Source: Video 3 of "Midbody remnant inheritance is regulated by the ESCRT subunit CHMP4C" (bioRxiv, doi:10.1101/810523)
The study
When an animal cell divides, the two daughters stay joined for a time by a thin bridge, the midbody, whose centre is called the Flemming body. Cutting of the bridge is called abscission and is carried out by the ESCRT machinery. The authors use light and electron microscopy in MDCK cells (dog kidney epithelium) to study what becomes of the midbody afterwards and which ESCRT proteins are involved.

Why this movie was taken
It follows one ESCRT-III protein in live cells during cytokinesis, to go with images of fixed cells. The MDCK cells co-express GFP-L-CHMP4B (green; CHMP4B joined to GFP by a 25-nm flexible linker, reported earlier not to delay abscission) and Cherry-tubulin (red; microtubules). No knockdown or drug is mentioned. Single two-colour panel, with a printed clock from 0 to 120 min; the frame interval and the microscope used for this movie are not stated. Scale bar 5 µm.

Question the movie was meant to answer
Where is CHMP4B relative to the bridge and its microtubules, and does either signal change over time?

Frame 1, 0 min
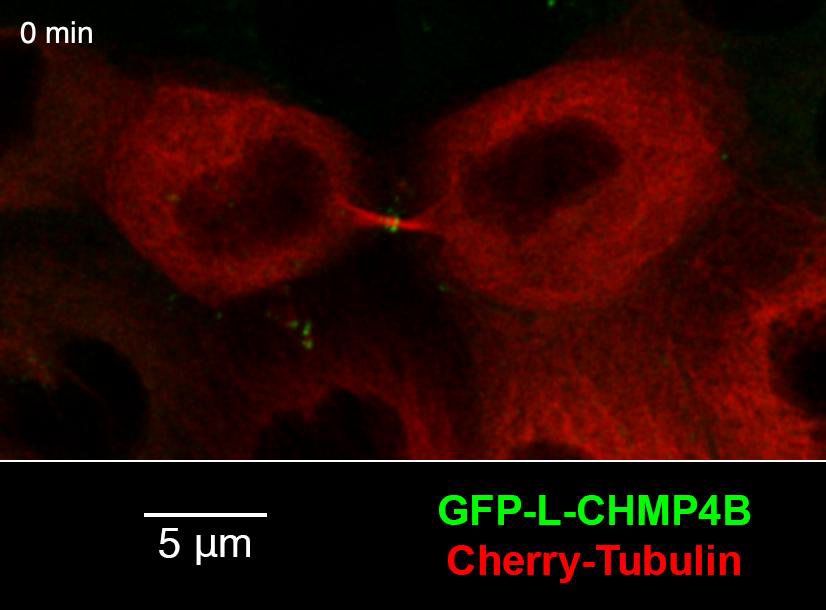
Two daughter MDCK cells are in late cytokinesis, still joined by an intercellular bridge about 4 µm long. Cherry-tubulin shows a tight microtubule bundle running through it from cell to cell, with no obvious break on either side of the centre. Each daughter already has a spread, interphase-like microtubule network around a dark, tubulin-poor nucleus, so the spindle is gone and the bridge bundle is its remaining derivative.

GFP-L-CHMP4B is already at mid-bridge, where the Flemming body should lie, as two faint bands about 0.3 µm apart, close to the resolution limit. The band toward the right daughter is about twice as bright. Each band has spots at the edges of the bundle, as a ring seen from the side would. In other animal cells, CEP55 at the Flemming body recruits ALIX and ESCRT-I, which bring in CHMP4B; ESCRT-III builds up as rings on both sides of the Flemming body, then spirals grow away from it (PMC7873843), while spastin severs the microtubules. Its presence here therefore suggests that the abscission machinery is assembling, not that cutting has begun.

The scattered CHMP4B puncta elsewhere are probably endosomal ESCRT-III or aggregates of the tagged protein. The movie will test whether CHMP4B stays central or spreads along the bridge, and whether the microtubules on one or both sides are lost. Tubulin loss alone would not prove that the membrane has been cut.

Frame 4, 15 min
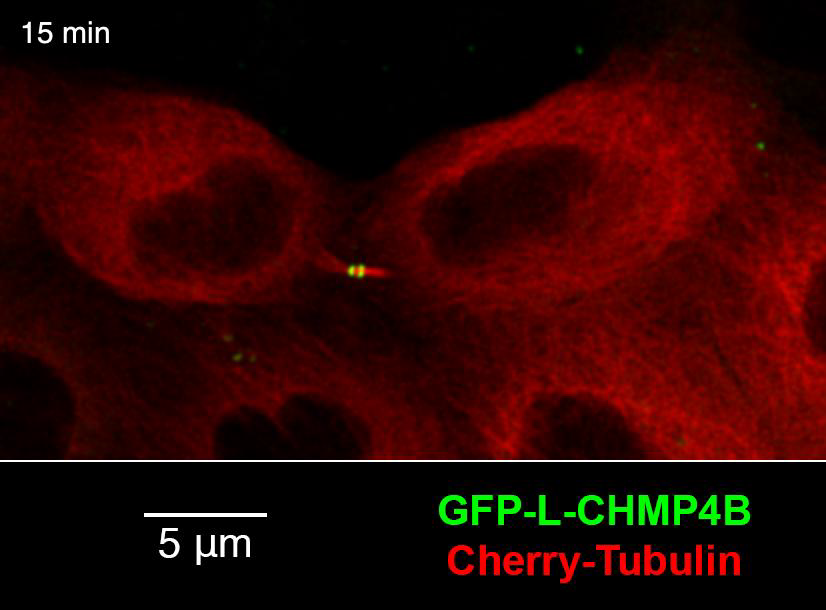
CHMP4B is accumulating on both sides of the bridge centre. The two bands, faint at the start, brighten through 15 min and now lie about 0.4 µm apart, with tubulin signal between them. The band toward the left daughter was the weaker one and gains most, almost threefold, so the two are now of similar brightness; focus may add a little to this. It fits ESCRT-III polymerising as rings or cuffs against the membrane at the two rims of the Flemming body, as reported in other animal cells. Neither band has visibly extended toward a daughter.

The bridge microtubules are becoming asymmetric. The arm toward the left daughter thins to a faint strand by 15 min, while the other keeps a short, bright stub. Local microtubule disassembly, perhaps spastin-driven, is possible, but the arm may also be tilting out of focus. The daughters are spreading toward each other, narrowing the gap around the bridge. Nothing yet shows that the membrane has been cut.

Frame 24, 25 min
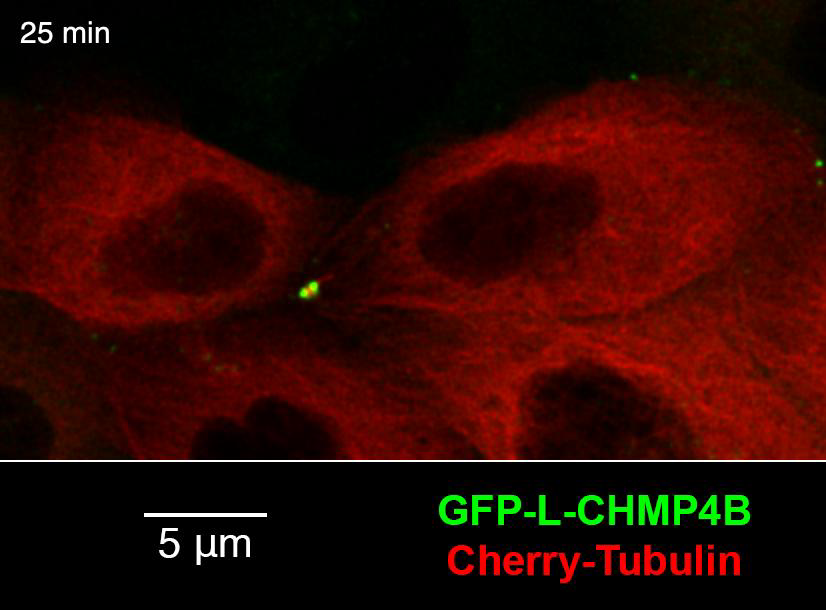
The bridge has probably been cut on the side toward the left daughter. By 20 min, the last faint microtubule strand on that arm is gone while the opposite stub remains, and the authors mark abscission beside the left CHMP4B band. This favours true microtubule loss over my earlier alternative of a tilting arm. By 25 min the CHMP4B pair has swung from nearly in line with the bridge to about 35° oblique and shifted about 2 µm away from the right nucleus, as expected if one anchor is released. In HeLa cells the microtubules are severed well before the membrane, and the midbody turns when the membrane goes (PMC10908825), so the swing is better evidence than the tubulin loss. The membrane is unlabelled, so the cut itself is inferred.

CHMP4B keeps accumulating in both bands, its total rising by at least half between 15 and 25 min. No extension toward the cut is visible, though a brief one could fall between 5-min time points. The Flemming body thus keeps its ESCRT-III after the first cut, perhaps ready for a second. The remaining tubulin arm is now a faint, tilted thread toward the right daughter; disassembly or loss of focus could explain this, so a second cut is not shown.

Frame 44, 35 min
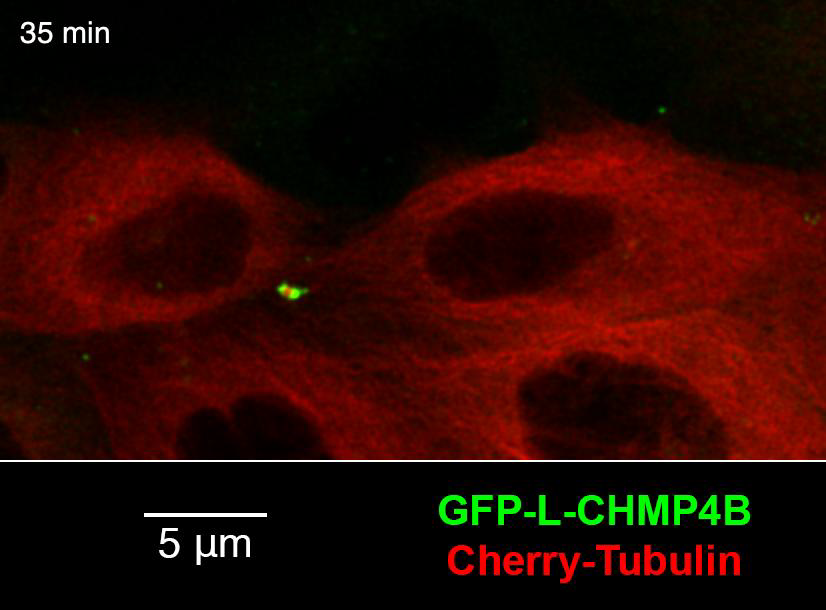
The remaining bridge arm has now lost its microtubules too. The faint tubulin thread toward the right daughter is gone by 30 min, where the authors mark microtubule clearance, and it has not returned at 35 min. This favours disassembly over the loss of focus I considered earlier. The two arms have therefore cleared one after the other, about 10 min apart, while tubulin persists between the CHMP4B bands, probably protected in the dense Flemming body.

CHMP4B has become lopsided on the arm that just cleared. At 30 min the band toward the right daughter tapers into a wedge on that side, and by 35 min a thin projection reaches about 0.5 µm beyond it; this band now holds roughly twice the CHMP4B of its partner. In other animal cells ESCRT-III narrows into such a cone as it grows toward a cut site, so extension along the right arm is likely. The pair changes angle while the projection stays, which makes tilt a weaker explanation.

The pair has turned from oblique to nearly in line with the former bridge and lies about 1 µm farther from the right nucleus, keeping pace with the left daughter. Whether membrane still ties it to the right daughter cannot be seen, so a second cut is not established.

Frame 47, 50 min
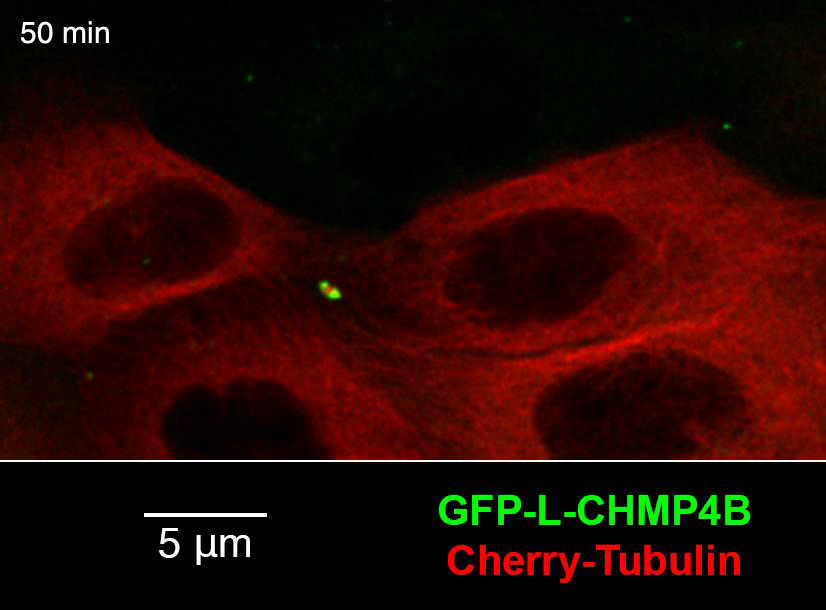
The Flemming body is now moving away from the left daughter, as expected if the first cut freed it on the left. From 35 to 50 min, its distance from the left nucleus roughly doubles, from about 2 to 4 µm, while its distance from the right nucleus shrinks from about 5.4 to 4.7 µm. Its keeping pace with the left daughter was therefore only a passing phase. A membrane tether to the right daughter could explain this, but so could adhesion to its surface or drift of the cells, whose nuclei are also moving apart.

CHMP4B stays in two bands with tubulin between them, and neither arm regains a microtubule bundle. The projection is still there at 40 min, the band toward the right daughter is only elongated at 45 min, and it is blunt by 50 min. Because the projection kept pointing to that side while the pair swung, a real ESCRT-III extension that is then withdrawn or disassembled fits better than tilt. Total CHMP4B also falls by about a fifth between 45 and 50 min, although it is still brighter than at 15 min. Either remodelling without a cut or turnover after a second cut is possible. The midbody's core thus outlasts the bridge microtubules by at least 20 min.

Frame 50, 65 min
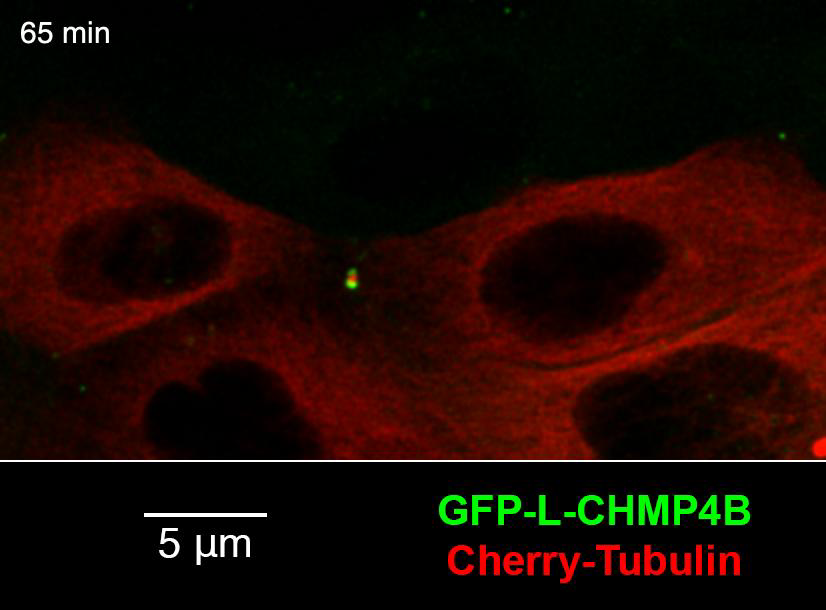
The midbody remnant is losing CHMP4B, and unequally. Its total falls by about another third from 50 to 60 min, to roughly half of the 35–45 min level, and stays near there at 65 min. Both bands decline, but the one toward the left daughter, on the first-cut side, is left with only about 40% of its partner's signal. The tubulin core stays bright and scattered CHMP4B puncta do not dim in step, so focus or bleaching is unlikely; partial ESCRT-III disassembly, perhaps by VPS4, fits better.

A short tubulin spike briefly extends past the band toward the right daughter at 55 min. At 60 min it is a thin tail reaching about 0.9 µm from the core with a faint CHMP4B spot at its end, and at 65 min it is gone. It could be a remnant of the right arm or of its membrane stalk, brought into view as the body turns, but a chance neighbour cannot be excluded.

The remnant also pivots freely, no longer held in line by a stiff bridge: it is oblique through 55 min and almost perpendicular to the former axis at 60 and 65 min. A flexible stalk would allow this, so the turn does not show a second cut. The daughters' nuclei move apart, leaving the remnant roughly midway, about 5 µm from each.

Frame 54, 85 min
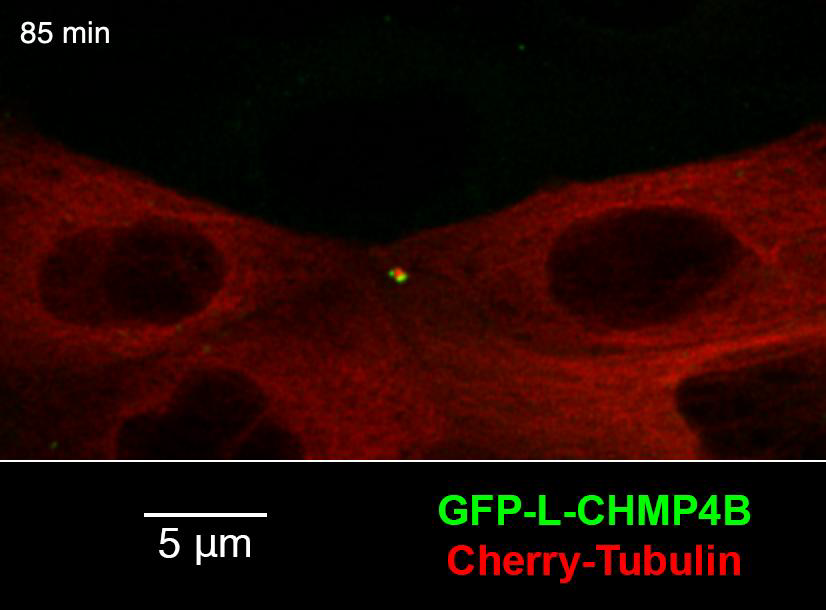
The midbody remnant persists as a stable structure between the separating daughters, and its CHMP4B stays uneven. The band that faced the left daughter remains at about a third of the other's signal at every time point from 70 to 85 min, while the pair turns by about 70° from perpendicular to oblique. An inequality that survives this turn is unlikely to be tilt or focus, so the remnant has probably lost more ESCRT-III from the side of the first cut. The total no longer falls much, so the loss has nearly stopped. The core has kept its tubulin about 55 min after the second arm cleared, which suggests its packed microtubules are protected from disassembly or exchange slowly.

The remnant moves about 2 µm in the direction of the right daughter, whose nucleus moves almost 3 µm the same way while the left nucleus barely shifts. It ends about 6 µm from the right nucleus and 7 µm from the left. A membrane stalk to the right daughter would explain this, but so would a shift of the daughters' contact zone carrying an adherent remnant.

Cytoplasmic tubulin fills in around it, probably as the daughters spread, though focus may contribute; no bridge bundle re-forms.

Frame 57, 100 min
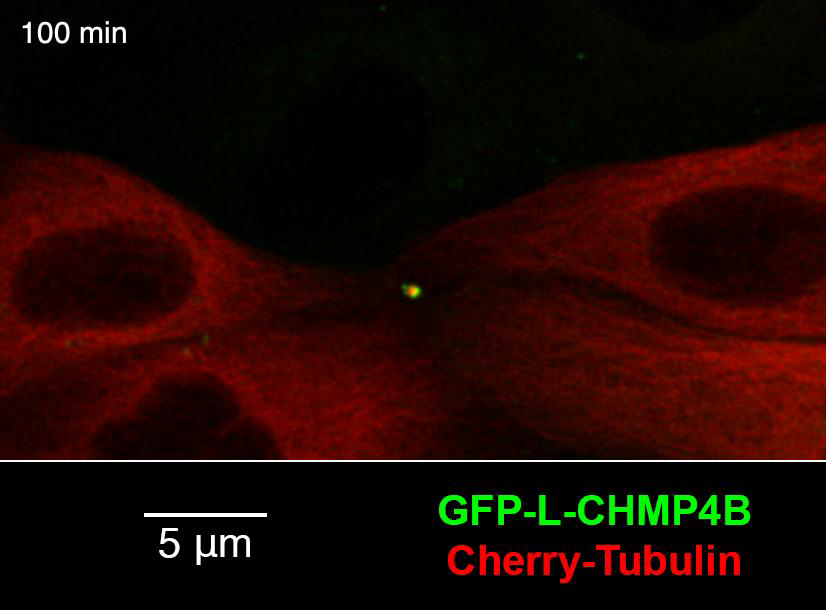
The midbody remnant stays at the daughters' contact zone while the cells pull apart, so it seems to be held there rather than towed by either daughter. Between 85 and 100 min the right nucleus retreats about 4 µm and the left roughly 1.5 µm the other way, yet the remnant shifts only about 1 µm, keeping close to the notch where the daughters' free margins meet. It ends about 9 µm from the left nucleus and nearly 10 µm from the right. This weakens a short, taut stalk to the right daughter, though nuclei can move within their cells and a slack stalk would not show.

Cytoplasmic tubulin thins around the remnant, reversing the earlier filling-in, probably as the stretching daughters thin there; a focus change could contribute. A tubulin-poor cleft widens between the right daughter and the neighbour below, probably their boundary.

CHMP4B and tubulin persist in the remnant about 70 min after the second arm cleared. The CHMP4B total is steady, and the spot toward the left daughter remains the weaker one, at roughly 30–40% of the other, so the imbalance left by the earlier decline is being maintained.

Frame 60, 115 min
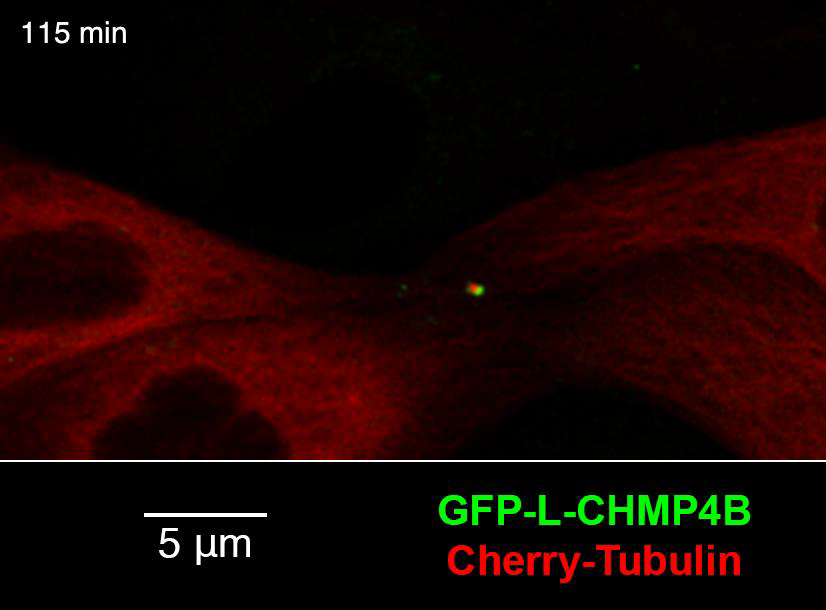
The midbody remnant now follows the right daughter, so my last note's idea that it is held at the daughters' notch no longer fits. It leaves the notch and moves about 2.5 µm in the direction of the right daughter, fastest between 105 and 110 min, when that cell's nucleus also retreats fastest. The nucleus covers nearly 7 µm, so any coupling is loose. In MDCK cells most remnants stay attached by a membranous stalk derived from the uncut arm (PMC7873843), and a slack stalk would explain this motion; adhesion to the right daughter's surface or dragging of the shared contact would too. A second cut remains unresolved.

CHMP4B and tubulin persist in the remnant, about 85 min after the second arm cleared. The small spot beside the brighter one at 100–105 min is the remnant's weaker CHMP4B band, still on the side toward the left daughter; it is dimmer and less separate by 110–115 min. Faint CHMP4B puncta appear behind the remnant at 110 min, about 1.3 µm away, and lie about 3 µm away by 115 min. Similar puncta come and go near it earlier, so they do not show that it shed a fragment.

The daughters' contact zone stays tubulin-poor, and a gap opens between the cells below, suggesting that the sheet is being stretched.

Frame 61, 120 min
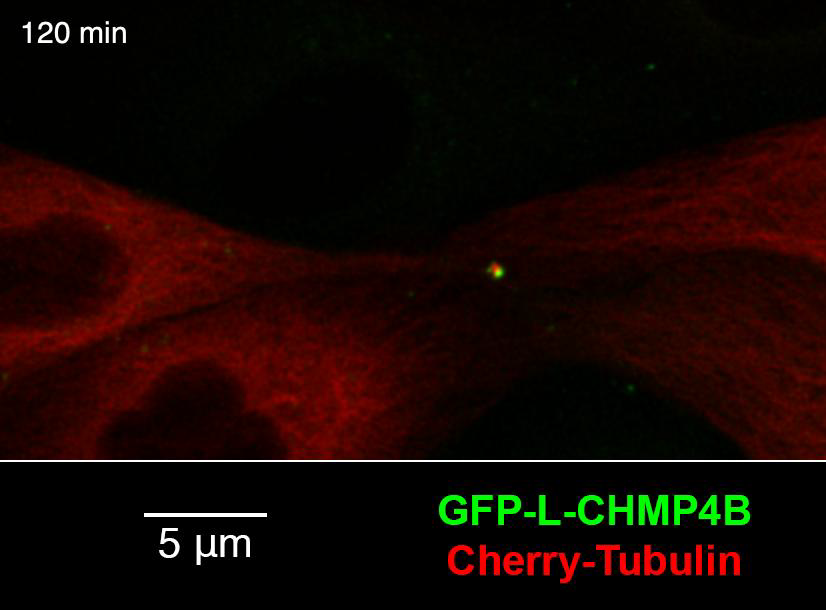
The midbody remnant ends the movie still intact and moving with the right part of the daughters' contact zone. It shifts about 1.2 µm, but roughly 0.8 µm of that is sideways to the division axis and is shared by the nearby free margins, so the sheet carries it. The rest, about 0.9 µm, is toward the right daughter while the left nucleus retreats about 1 µm. The authors mark it as an inherited remnant with uneven ESCRT distribution. The right nucleus has left the field, so coupling to that cell can no longer be measured; the movie does not itself show a membrane link, or exclude a second cut.

CHMP4B and tubulin persist about 90 min after the second arm cleared. One CHMP4B spot is much brighter than the other, and it is the same one, toward the right daughter, that has been brighter since 30 min through every change of angle. The imbalance is therefore probably real: ESCRT-III has been kept mainly on the side opposite the first cut, where a stalk from the uncut arm would lie.

A faint CHMP4B punctum remains behind the remnant, about 3.5 µm away. Similar puncta appear across the cells, so its origin is unknown.

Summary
Two MDCK daughters finish cytokinesis by clearing the bridge one arm at a time, leaving a midbody remnant with unevenly distributed ESCRT-III. At 0 min a microtubule bundle joins them, and CHMP4B already forms two faint bands at mid-bridge. By 15 min these are bright and flank a tubulin-containing core, consistent with ESCRT-III assembling at the rims of the Flemming body. In other animal cells such filaments constrict the membrane, while spastin removes microtubules.

The left arm loses its microtubules by 20 min, where the authors mark abscission; the right arm clears by 30 min. The membrane is unlabelled, so the first cut is inferred and a second is not established. CHMP4B extends toward the right daughter at 30–40 min, then about half is lost by 60 min, proportionately more from the left, first-cut side. The pair pivots, lying almost perpendicular to the old bridge axis at 60–70 min.

From 65 to 120 min the daughters' nuclei move apart and the sheet appears to stretch. The remnant stays in their contact zone and drifts toward the right daughter, keeping some CHMP4B and its core tubulin to the end, about 90 min after the second arm cleared. The authors mark it as inherited.

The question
CHMP4B sits at the bridge centre, as two bands on either side of a tubulin-containing core, and both signals change. CHMP4B rises at least twofold from 0 to 35–45 min, falls by about half by 60 min, then stays nearly steady. The band toward the right daughter is the brighter from 30 min to the end, whatever the pair's angle, so the imbalance is probably real rather than tilt. The bridge microtubules disappear from the left arm by 20 min and the right by 30 min, while core tubulin remains; a short tubulin tail shows on the right-daughter side at 55–60 min only.

The movie answers clearly for location, rise and fall, asymmetry and microtubule loss, in one cell pair. It does not show what the asymmetry does, and 5-min sampling could miss brief events such as an extension before the first cut.

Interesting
1. The arms clear about 10 min apart, although CHMP4B flanks both sides of the core. Cutting might be licensed on one side first. I am confident of the order here, and the authors mark the same order in two other cells, one control and one CHMP4C-depleted, but the cause is unknown. Many bridges imaged every 30 s with a membrane marker and tagged spastin or VPS4 would test this.

2. CHMP4B is kept mainly on the side away from the first cut. In MDCK cells most remnants stay joined by a stalk from the uncut arm, which contains ESCRT machinery (PMC7873843), so this pool may sit at the stalk's base; confidence is moderate for the asymmetry and low for its role. Photobleaching each band, with and without acute VPS4 inhibition, would show whether the pool is trapped or exchanging.

3. The remnant pivots yet stays in the contact zone, finally drifting toward the right daughter. A flexible membrane stalk could hold it, as that earlier work would predict, but adhesion or sheet stretching fits this movie as well. Correlative electron microscopy of the same remnant, or photobleaching a plasma-membrane marker on it to see whether it refills from one daughter, would decide.

